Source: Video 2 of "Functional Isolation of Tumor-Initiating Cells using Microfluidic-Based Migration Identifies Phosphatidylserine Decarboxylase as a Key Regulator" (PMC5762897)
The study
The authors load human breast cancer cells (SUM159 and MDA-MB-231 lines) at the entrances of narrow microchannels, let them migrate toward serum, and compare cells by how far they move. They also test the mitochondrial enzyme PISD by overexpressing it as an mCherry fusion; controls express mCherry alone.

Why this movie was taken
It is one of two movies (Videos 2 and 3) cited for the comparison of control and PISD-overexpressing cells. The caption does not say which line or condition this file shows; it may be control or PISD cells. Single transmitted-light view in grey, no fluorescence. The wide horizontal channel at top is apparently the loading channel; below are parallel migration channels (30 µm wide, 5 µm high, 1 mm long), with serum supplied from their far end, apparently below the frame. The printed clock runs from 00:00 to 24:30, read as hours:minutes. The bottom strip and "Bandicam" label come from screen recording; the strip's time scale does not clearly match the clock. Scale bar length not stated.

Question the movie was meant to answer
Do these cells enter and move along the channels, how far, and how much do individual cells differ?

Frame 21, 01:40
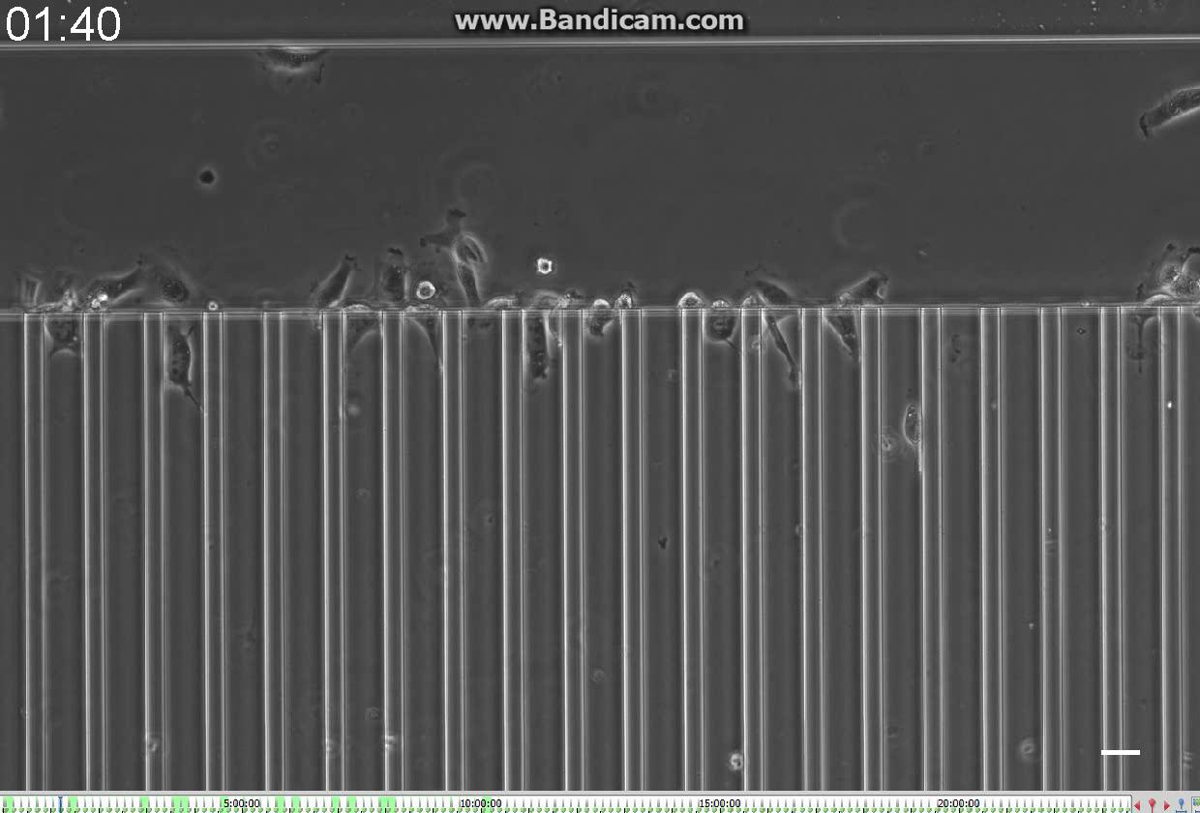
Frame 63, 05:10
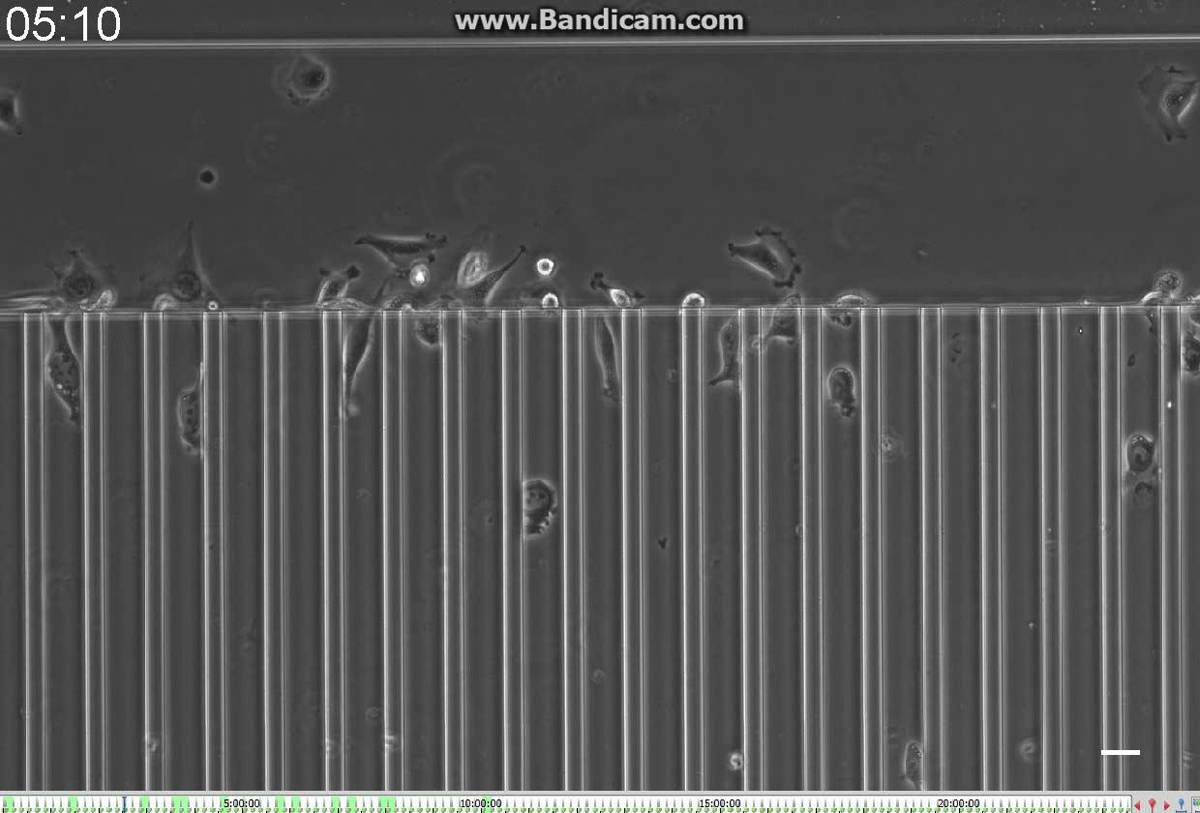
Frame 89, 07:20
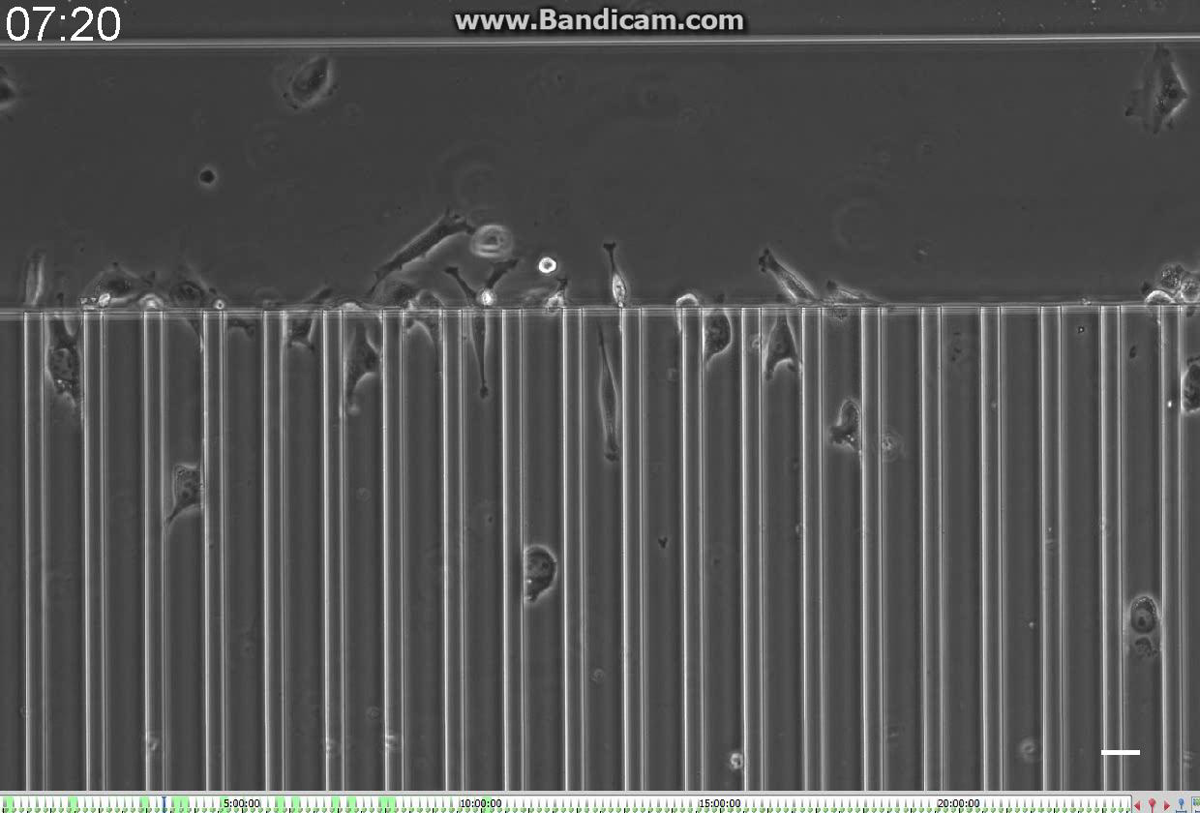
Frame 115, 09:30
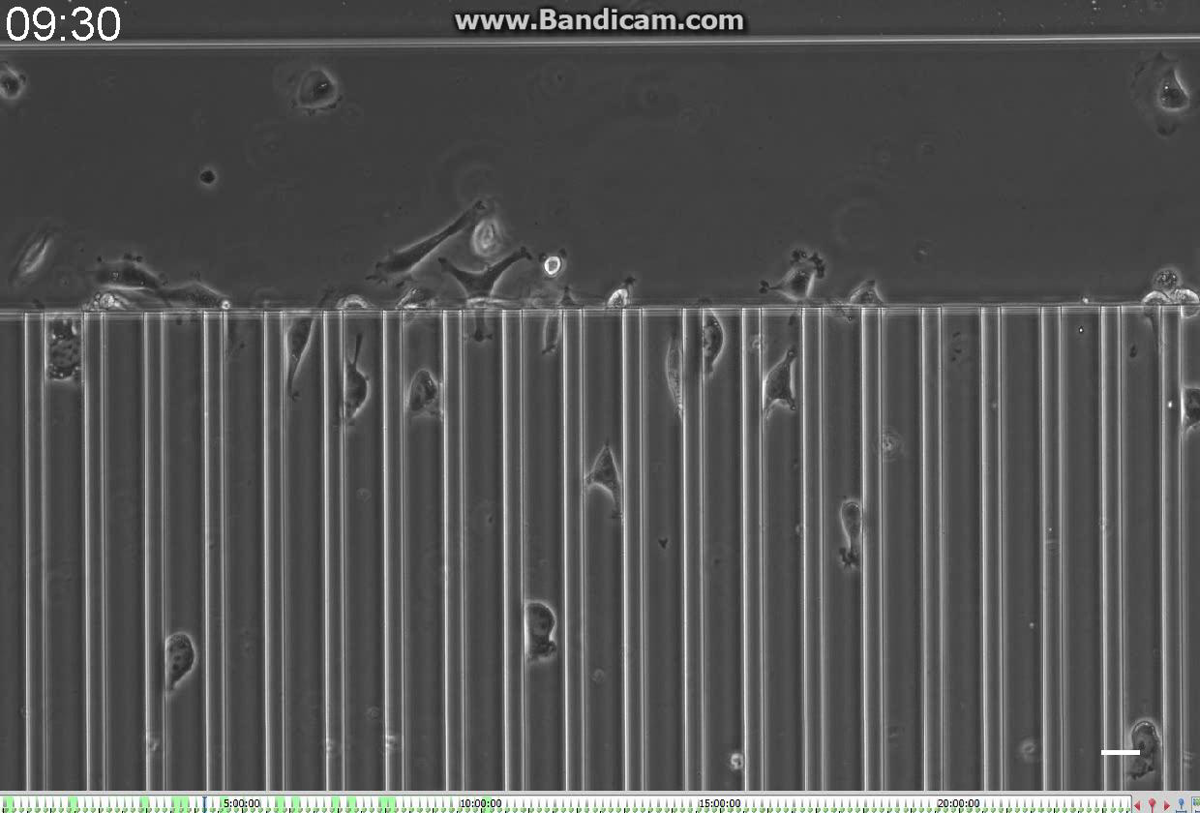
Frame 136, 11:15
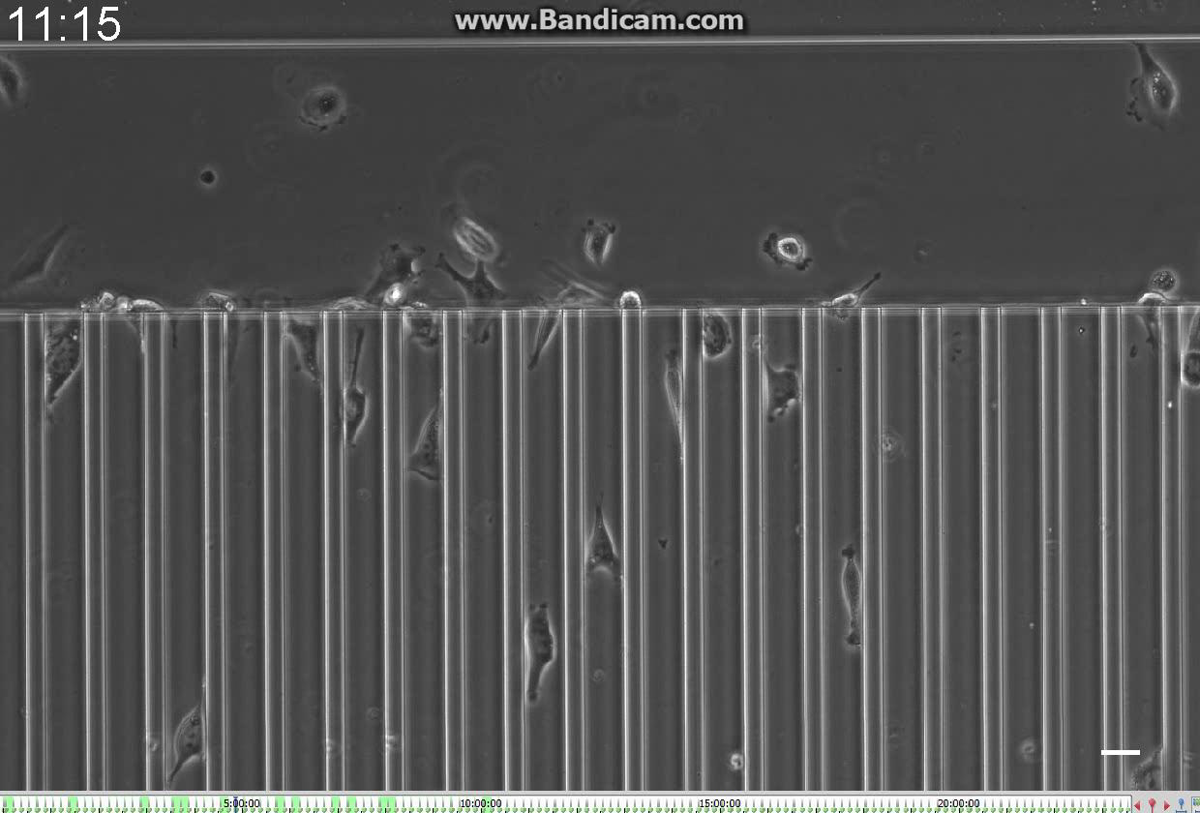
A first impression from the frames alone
Cells stay round for many hours, then spread or slip into a channel in under about an hour. Seen: a phase-bright round cell sits at one mouth from the start to about 07:40, and is gone when a new elongated cell appears just inside at 08:20-09:05. A second body is round at the neighbouring wall end from about 08:20 to 16:05, and is gone when an elongated granular cell appears in the same channel by 16:45. A small round chamber cell lasts from about 01:20 to 09:45, then a spread, crawling cell is there by 10:30. Inference: prolonged rounding is a waiting state rather than death or mitosis, and low adhesion may ease passage under the ceiling. The first two appear to become the two shared-channel cells, which later keep rounding. That would suggest a lasting, cell-specific weak-adhesion state. Identity across the entry gaps is inferred from position.

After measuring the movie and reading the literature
Some round waiting cells later spread or enter
Two of the three named cells stayed round for about three to eight hours (the movie's two clocks disagree), after which one slipped into a channel and one spread out, neither dividing; the third kept changing shape before it entered, and further measurement speaks against a lasting weakly attached cell type.

Cells waiting at the mouth of a narrow channel could be dead, dividing, or not yet committed. The first reader proposed that three bodies here are live cells in a prolonged round, weakly attached state, and that two keep the habit inside a channel.

The larger idea fails its available tests. Cell A, inside the channel, had a low aspect ratio in 18% of images before cell B joined it, within the 0-29% of ten other channels, and 57% afterwards. Another entrant sat as a dome at its mouth for about ten images and then was never round inside (0 of 16). Adhesion and nuclear state cannot be measured in these movies. What makes A round later, its neighbour or simply time, is untested; its compaction had begun before B entered.

The basic observation holds for 2 of 3 named cells, using only the 58 distinct images. A sits as a bright dome for 17 image intervals, streaks down the wall, straddles the mouth and is inside by frame 110. C was a crawling spindle, rounded for 18 intervals, then spread and crawled away as one cell. B does not fit: it was a spindle, rounded, extended arms again and then entered, its outline caught straddling the mouth.

How long is "many hours"? The printed clock gives 7-8 h, the acquisition strip about 3 h. A Video 3 mitosis favours the strip, the fastest cell's speed the clock. I leave this open.

Division is a real source of round cells: of four followed in Video 3, two divided, one stayed round to the end and one stayed domed at a mouth. The full sequence did not repeat there. C differs from the dividing cells (17-20 against 27-29 px, one cell out), though mitotic slippage is not excluded. Ease of passage is unsupported: A and B were mid to slow, while another domed entrant was the fastest fragment.

Source figures and supplements showing this assay that I opened plot distance, not waiting shape. The nearest opened paper describes interphase rounding after partial de-adhesion, with respreading; delays before confinement, rounded non-chemotactic cells and stable weak-adhesion mechanotypes are also in print. What remains is two spontaneous cases in a migration chip. The useful point is practical: a bright round body at a mouth should not be scored as dead or non-migratory from one frame.

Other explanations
1) Mitosis for A, B or C: about 0.05. Two Video 3 divisions are positive controls; dividing cells are larger (27-29 px in the free one), round about 5 images where timed, and end as two. C is 17-20 px, round 18 intervals, one cell out.
2) Mitotic arrest and slippage in C: about 0.1-0.15. Fits long rounding with one cell out; small size speaks against; no nuclear label.
3) Death or debris: excluded for A, B and C by later movement. Possible for the Video 3 long-round cell, which shrinks (24.5 to 22.3 px).
4) Identity swap: about 0.03 A, 0.05 B, 0.05 C; straddling outlines and one-in-one-out argue against.
5) Slow first attachment after trypsin: possible for A (domed from image 1); excluded for B and C, spread earlier.
6) Sharing a channel, or elapsed time, causes A's later rounding: about 0.6, favoured by the before/after split (18% to 57%). A's compaction starts before B entered (38% in the last 8 images before, 0% in the first 9), so contact alone is not proven.
7) Lasting cell-intrinsic weak adhesion: about 0.04.

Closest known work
Nearest: PMC10165398 (opened, passages): interphase cells actively round after partial loss of adhesion and can respread. Same kind of event; there induced by enzyme. Left as new here: spontaneous rounding and respreading in one chamber cell (C), and one domed cell (A) entering a channel, in a migration chip; descriptive only.
PMC4435023 (opened, passages; earlier chip with shared author Y.-C. Chen): chemotactic MDA-MB-231 cells elongated, non-chemotactic ones rounded after retrieval, and elongated shape persists over days of colony growth. Population link of shape to migration; no pre-entry waiting tracked in the passages read.
PMC12014391 (opened, passages): weakly adherent breast cancer cells migrate more and keep a stable mechanotype in vivo; measured by shear, not shape.
PMC3112217 (opened, passages): individual MDA-MB-231 and other cells show delays of minutes to hours at a taper; not rounding.
PMC7275471 (abstract only): stiff, weakly adhering cells move better.

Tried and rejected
All 298 frames as independent samples (58 distinct). The printed clock as true time (conflicts with the strip; internal checks disagree). Temporal-median background for tracks (absorbs slow cells, leaves ghosts), replaced by a column background. Mitosis for C, tested against Video 3 divisions. The 38%/46% excess as evidence of a cell trait: the cells were chosen for rounding, and the before/after split removes the excess for A before sharing. Wall-to-wall wedging as cause of low aspect ratio: my wall-contact flag changed no value, so that control was uninformative. Video 1 against Fig 1e to calibrate the clock: positions do not clearly match.

